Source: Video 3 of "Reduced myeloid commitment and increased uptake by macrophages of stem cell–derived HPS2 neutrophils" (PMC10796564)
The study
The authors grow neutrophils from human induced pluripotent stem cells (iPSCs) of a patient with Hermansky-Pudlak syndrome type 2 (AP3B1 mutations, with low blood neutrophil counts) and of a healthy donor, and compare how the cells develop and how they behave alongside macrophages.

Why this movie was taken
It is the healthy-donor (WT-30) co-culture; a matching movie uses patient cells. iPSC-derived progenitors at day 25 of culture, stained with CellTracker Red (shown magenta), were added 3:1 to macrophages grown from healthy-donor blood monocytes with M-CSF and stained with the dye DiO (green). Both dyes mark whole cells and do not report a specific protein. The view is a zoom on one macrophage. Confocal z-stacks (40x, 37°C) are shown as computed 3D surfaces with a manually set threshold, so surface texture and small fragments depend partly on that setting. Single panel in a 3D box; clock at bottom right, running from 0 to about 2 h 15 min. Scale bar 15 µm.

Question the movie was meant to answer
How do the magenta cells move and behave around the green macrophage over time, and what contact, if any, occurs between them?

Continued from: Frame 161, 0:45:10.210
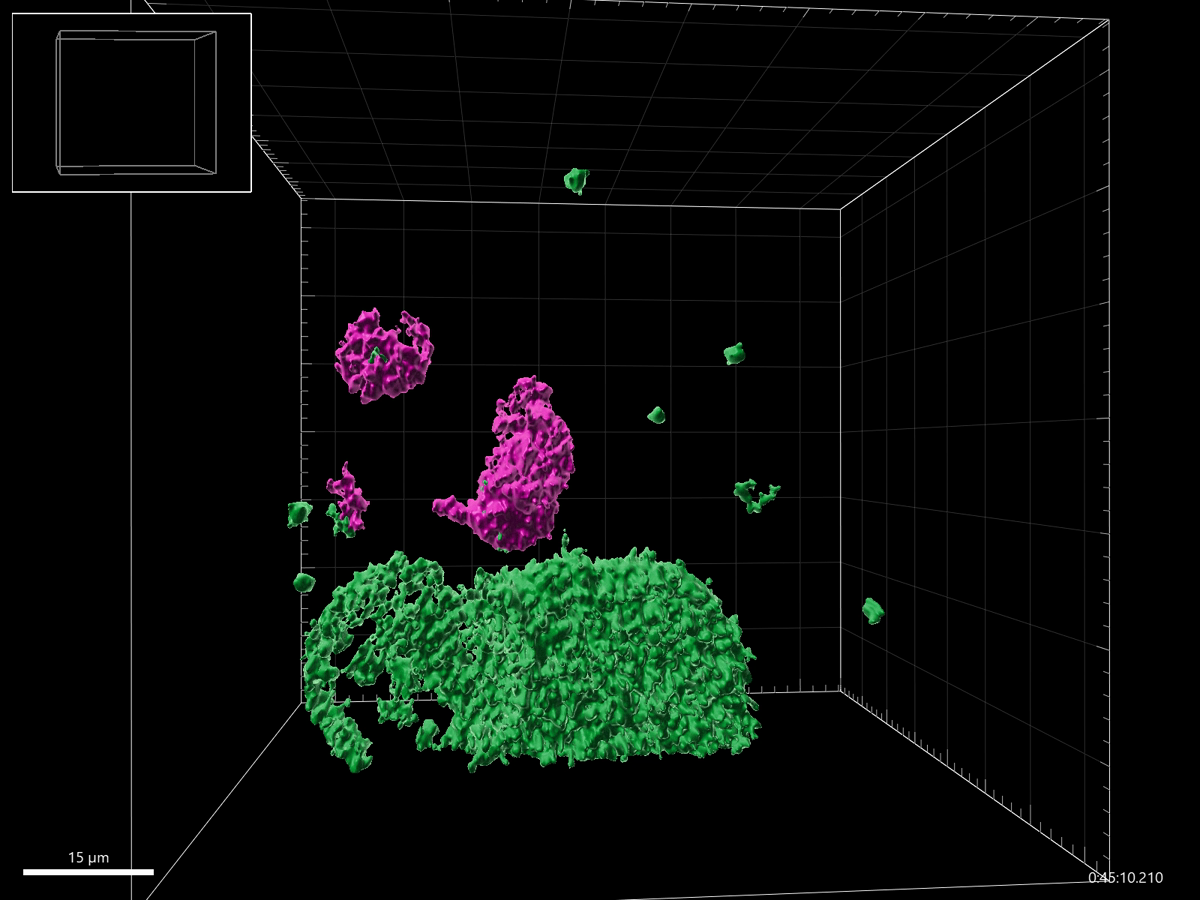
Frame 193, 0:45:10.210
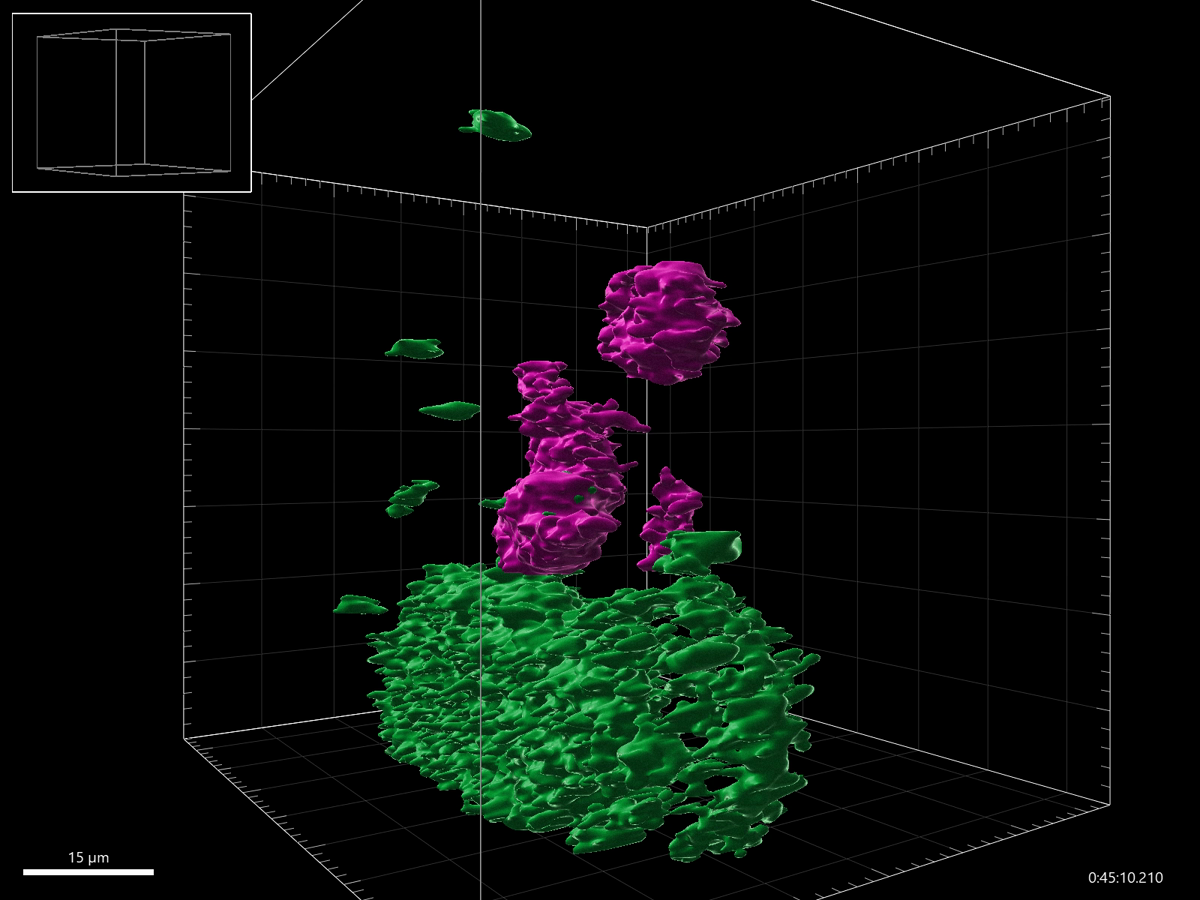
The co-culture is paused at 45 minutes while the viewpoint turns, so no cell has moved, but the turn shows how closely the progenitors and macrophage are placed. The lower progenitor's base lies just outside the macrophage's upper border, with a slim gap at some angles and overlap at others. Brief surface contact therefore remains possible. No view shows a macrophage cup around the progenitor or a progenitor inside the macrophage, which supports proximity without uptake.

From the side the column resolves into a rounded lower part and a drawn-out upper part offset in depth, as expected if the original pair is still together, one partner above the other. The round progenitor farther away is separate, meeting them only in line of sight.

The macrophage's perforated lobe has real depth and adjoins the dense body across a notch. That argues against a single thin sheet; a vacuolated or weakly stained region fits better, though axial blur exaggerates thickness. A second macrophage is less likely, since the lobe grew out of the tapered end.

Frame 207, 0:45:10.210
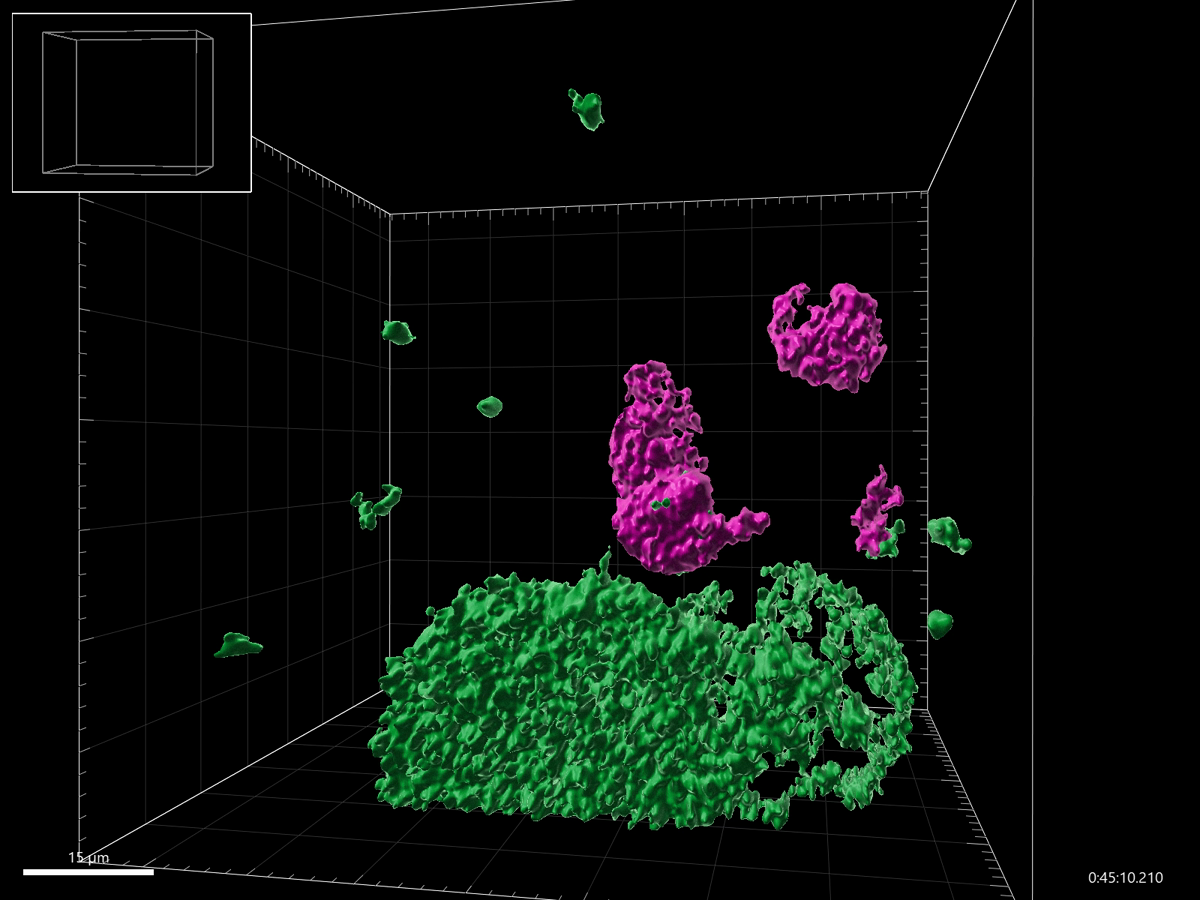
The co-culture is still paused at 45 minutes while the viewpoint turns toward face-on, so no cell has moved or let go. From this side, a slim gap of about 1-2 µm separates the lower progenitor's rounded base from the macrophage. The earlier overlap was therefore at least partly line of sight, and a broad adhesive contact or phagocytic cup looks unlikely. The macrophage's short DiO spike still rises beside that base, so a fine touch remains possible.

The side extension clearly belongs to the lower progenitor and runs alongside the macrophage, not into it, as a crawling cell's protrusion might. The upper partner stays offset behind. The DiO patch on the lower cell sits away from the macrophage-facing end, so it is weak evidence for current contact.

Near the perforated lobe, a small CellTracker body carries DiO at its base, while the larger DiO piece that seemed attached is separate. This body could be a cell fragment or a partly rendered progenitor; uptake is not shown.

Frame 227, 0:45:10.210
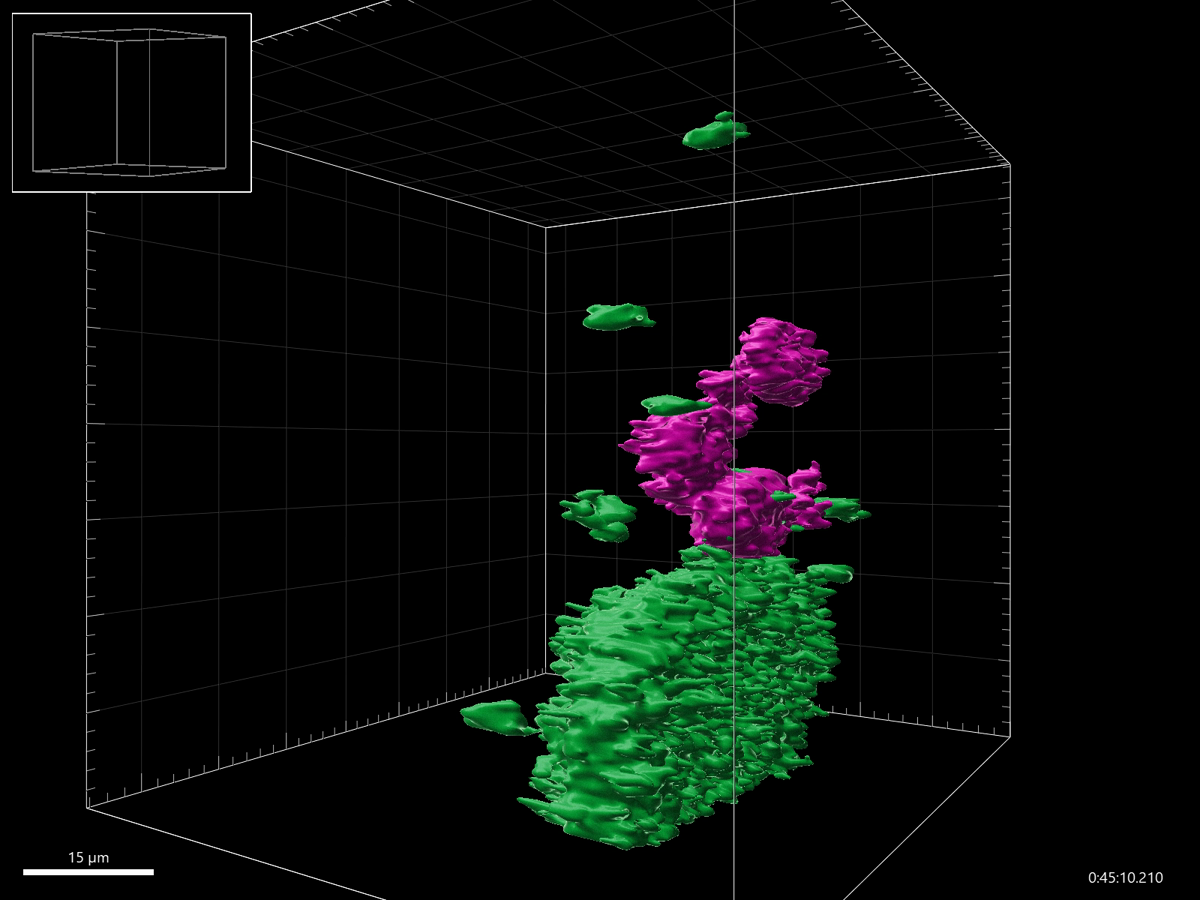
The co-culture is still paused at 45 minutes while the viewpoint turns, so no progenitor has landed on the macrophage. The lower progenitor's base now meets the macrophage border, but a slim gap was clear face-on, so this is at least partly overlap in depth. The macrophage's short DiO spike stays close to that base through the turn, keeping a fine touch possible. No cup or enclosed cell appears.

The turn strengthens the two-cell reading: two rounded bodies join at a waist, offset in depth, and the upper one carries a small knob that could be a protrusion, a trailing end or a fragment stuck to it. A pair has stayed near the macrophage since the start, so adhesion between the partners fits better than a chance passing. The DiO piece now overlying the upper cell was free face-on, so it is not new contact.

The farther progenitor, notched face-on, looks rounded from here, suggesting incomplete dye rendering. The macrophage lobe's holes could share that cause, which weakens my vacuole idea.

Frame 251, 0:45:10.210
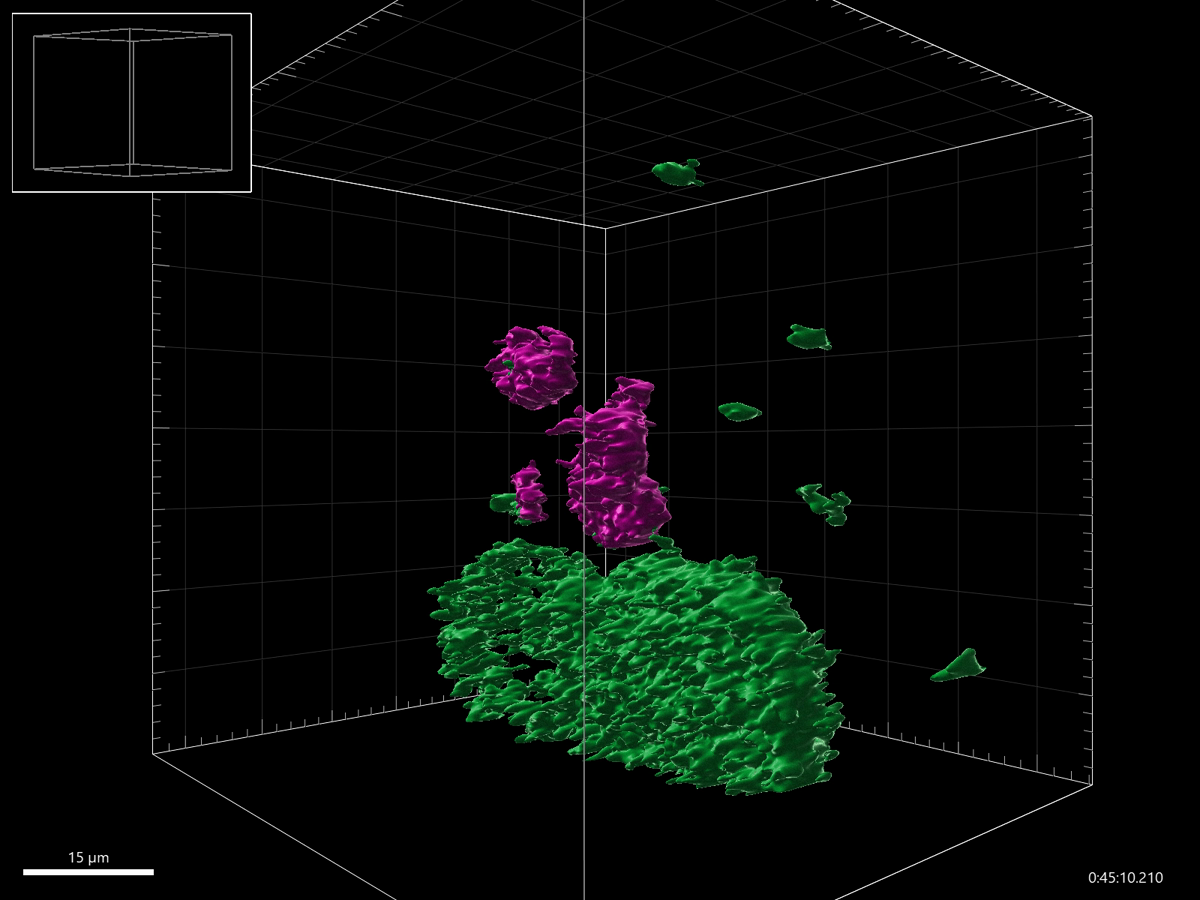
The co-culture is still paused at 45 minutes and only the viewpoint has turned, so no progenitor has moved, attached or let go. Seen end-on, the nearest progenitor sits within the macrophage's depth range, so the two are true neighbours. From the new side a slim gap separates most of its base from the macrophage, above the notch between the dense body and the perforated lobe. The short DiO spike stays beside that base throughout, making a fine macrophage touch more plausible but not proven. No cup or enclosed cell appears.

The small CellTracker body with DiO at its edge now stands clear of the progenitor, so its apparent attachment in the previous view was overlap; it could be a fragment or a partly rendered cell.

The joined progenitors merge into one continuous column from this side, but two rounded bodies and a waist were resolved earlier in the turn, so this is probably two adhering cells lined up and not one elongated cell. The farther progenitor is separate.

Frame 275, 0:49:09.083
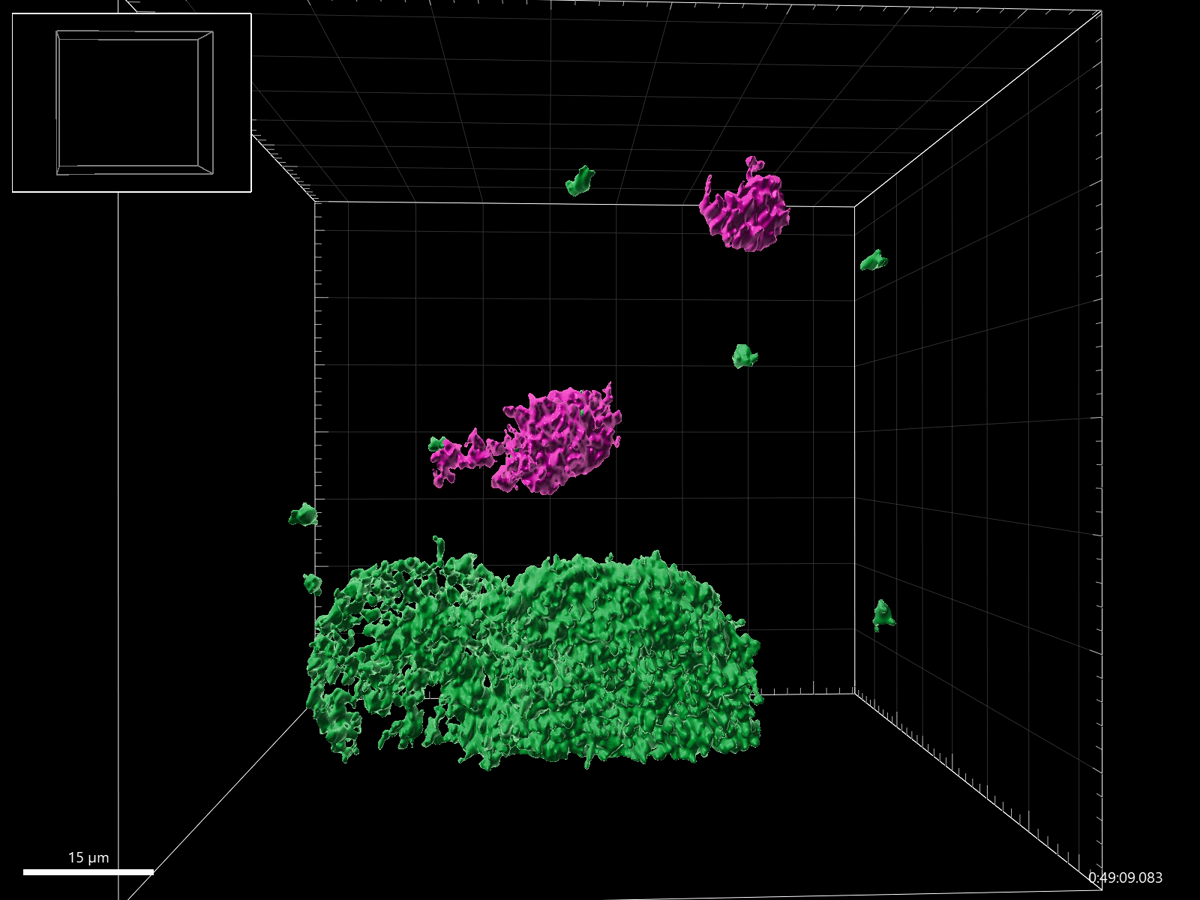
With time running again, the healthy progenitors drift off the macrophage's border and are neither held nor eaten. Within four minutes the gap widens from about 1-2 µm to about 5 µm, with no cup or enclosed cell. The macrophage's short DiO spike had disappeared by the first time step after the pause, and another now rises from the perforated lobe. If real, such turnover suits brief actin-driven probing.

At that first step the progenitors again show two rounded bodies joined at a waist, but only one main body stands out now. Similar merging occurred before 0:45 and resolved into two, so one partner probably lies behind the other, and parting is not shown. The thin, DiO-tipped extension is probably the small mixed-dye fragment, which lay just beside the pair a step earlier and is no longer separate, though a trailing uropod could look alike. The farther progenitor moves step by step about 45 µm across the view in four minutes, near 11 µm per minute. That is at the fast end for human myeloid leukocytes heading for a target (about 7 ± 5 µm per minute, PMC8152805), unless another cell replaced it.

The macrophage body barely moves. The lobe's holes partly fill with mesh, further favouring patchy dye at the threshold over stable vacuoles.

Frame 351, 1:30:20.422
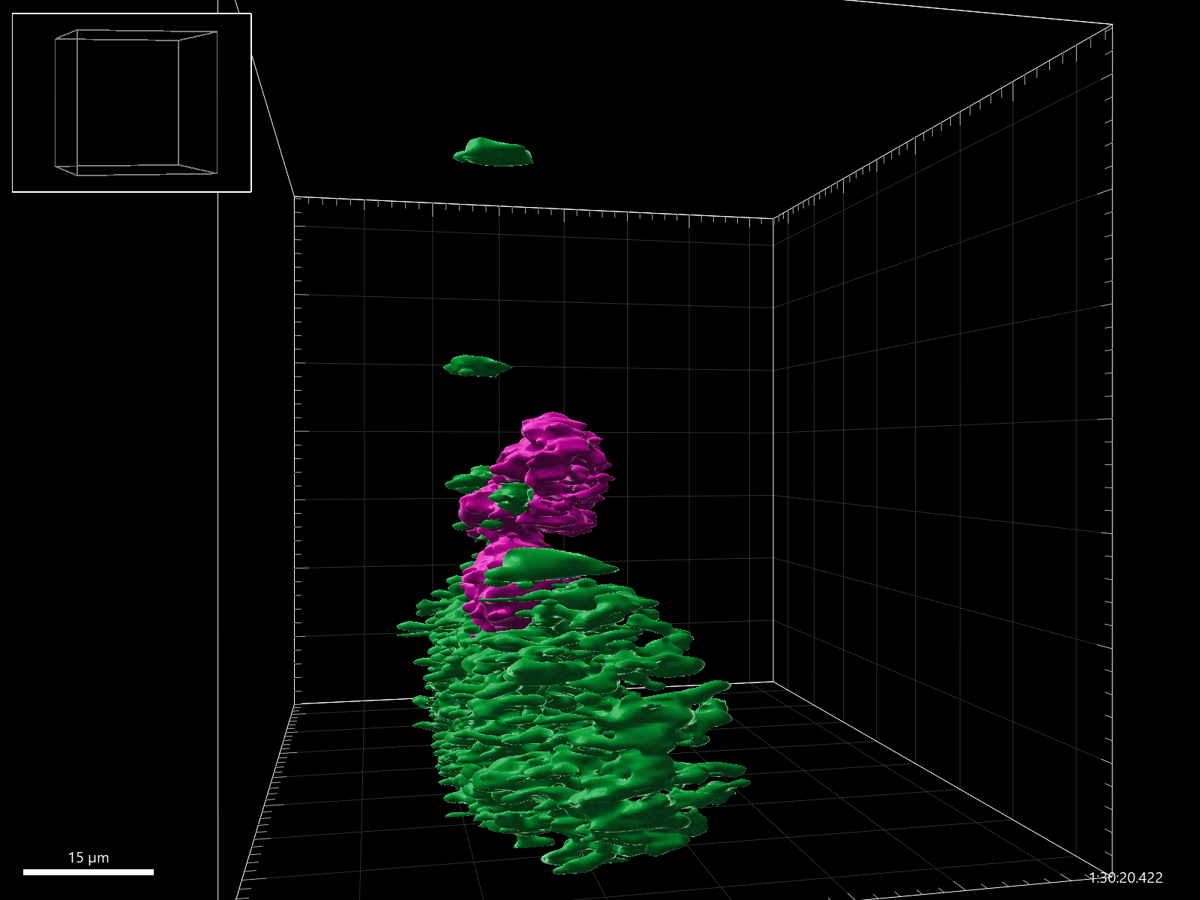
The healthy progenitor pair returns to the macrophage almost at once and then settles against it, giving the strongest case for real contact so far. By 0:50 two rounded CellTracker bodies joined at a waist are back with the lower one at the border, and at 0:53 it dips into the notch between dense body and lobe. So the departure I described was a brief excursion, unless newcomers replaced the pair. From about 0:55 to 1:23 the lower body hovers 0-2.5 µm off the border, with small DiO pieces appearing in the gap. At about 1:24 it drops into the notch and stays there for the six minutes to 1:30. With the clock paused, turning the view opens no gap beneath it. A large DiO piece now crosses part of its surface, but earlier in the turn it stood clear, so it is no sign of a cup.

This fits adhesion or probing; the cell remains largely exposed and joined to its partner, so uptake is not shown. The pair's persistence suggests adhesion between two cells, though incomplete division is possible.

Nearby, a ragged CellTracker fragment mixed with DiO persists, probably debris or vesicles that carry macrophage membrane. Another rounded progenitor passes the far flank at about 1:08-1:15.

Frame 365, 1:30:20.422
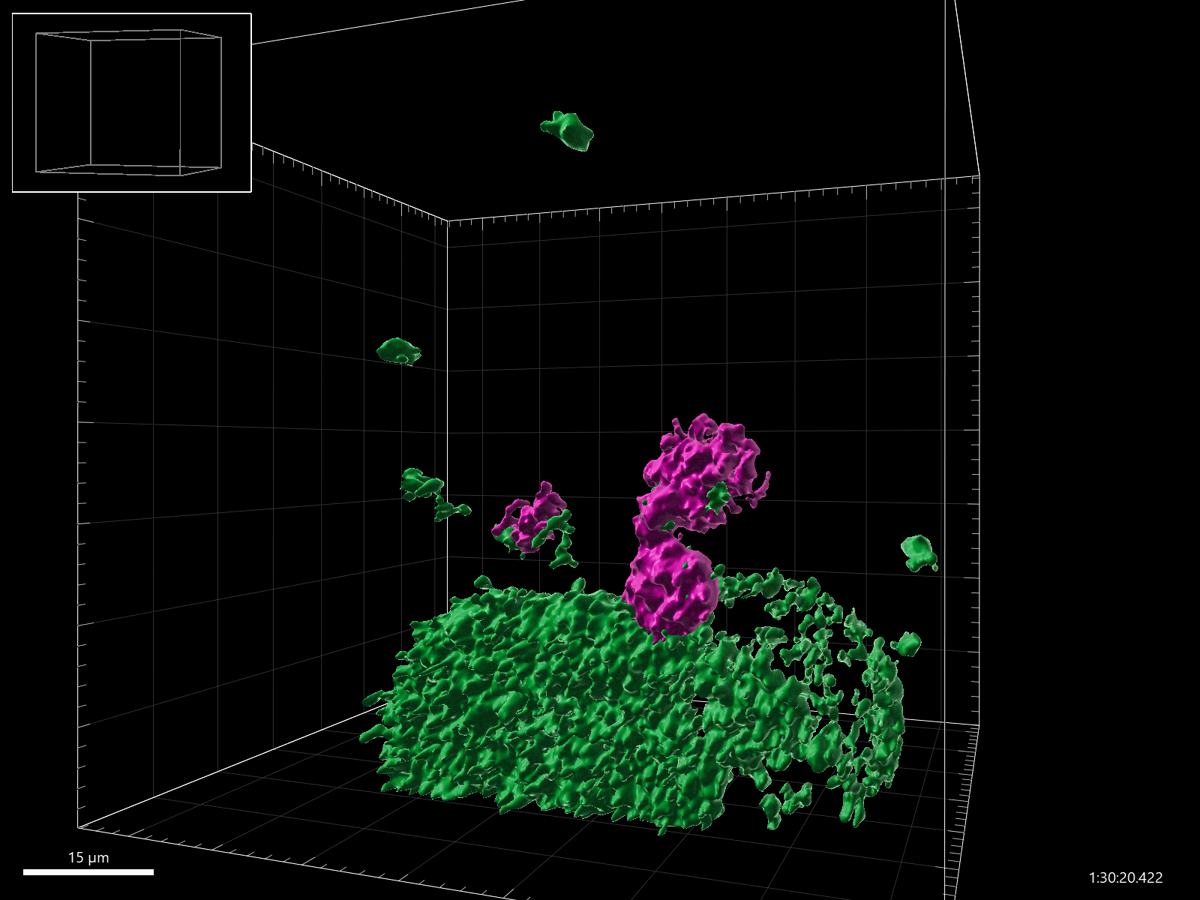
The co-culture is paused at 1:30 while the viewpoint turns, so no cell has docked further or let go. No gap opens between the lower progenitor and the macrophage at any angle, which strengthens true surface contact at the notch between dense body and lobe. The large DiO piece that crossed that cell swings well clear, confirming that it is detached and merely seen in line. The progenitor's near side is bare apart from small DiO specks, and it stays rounded, about 11 µm across. Adhesion or probing therefore fits better than engulfment, though a shallow cup on the hidden side remains possible.

A narrow neck still joins it to the upper cell, whose thin curved extension might be a retraction fibre or protrusion. The ragged CellTracker fragment is separate from both; its DiO strand hangs toward the macrophage without clearly joining it.

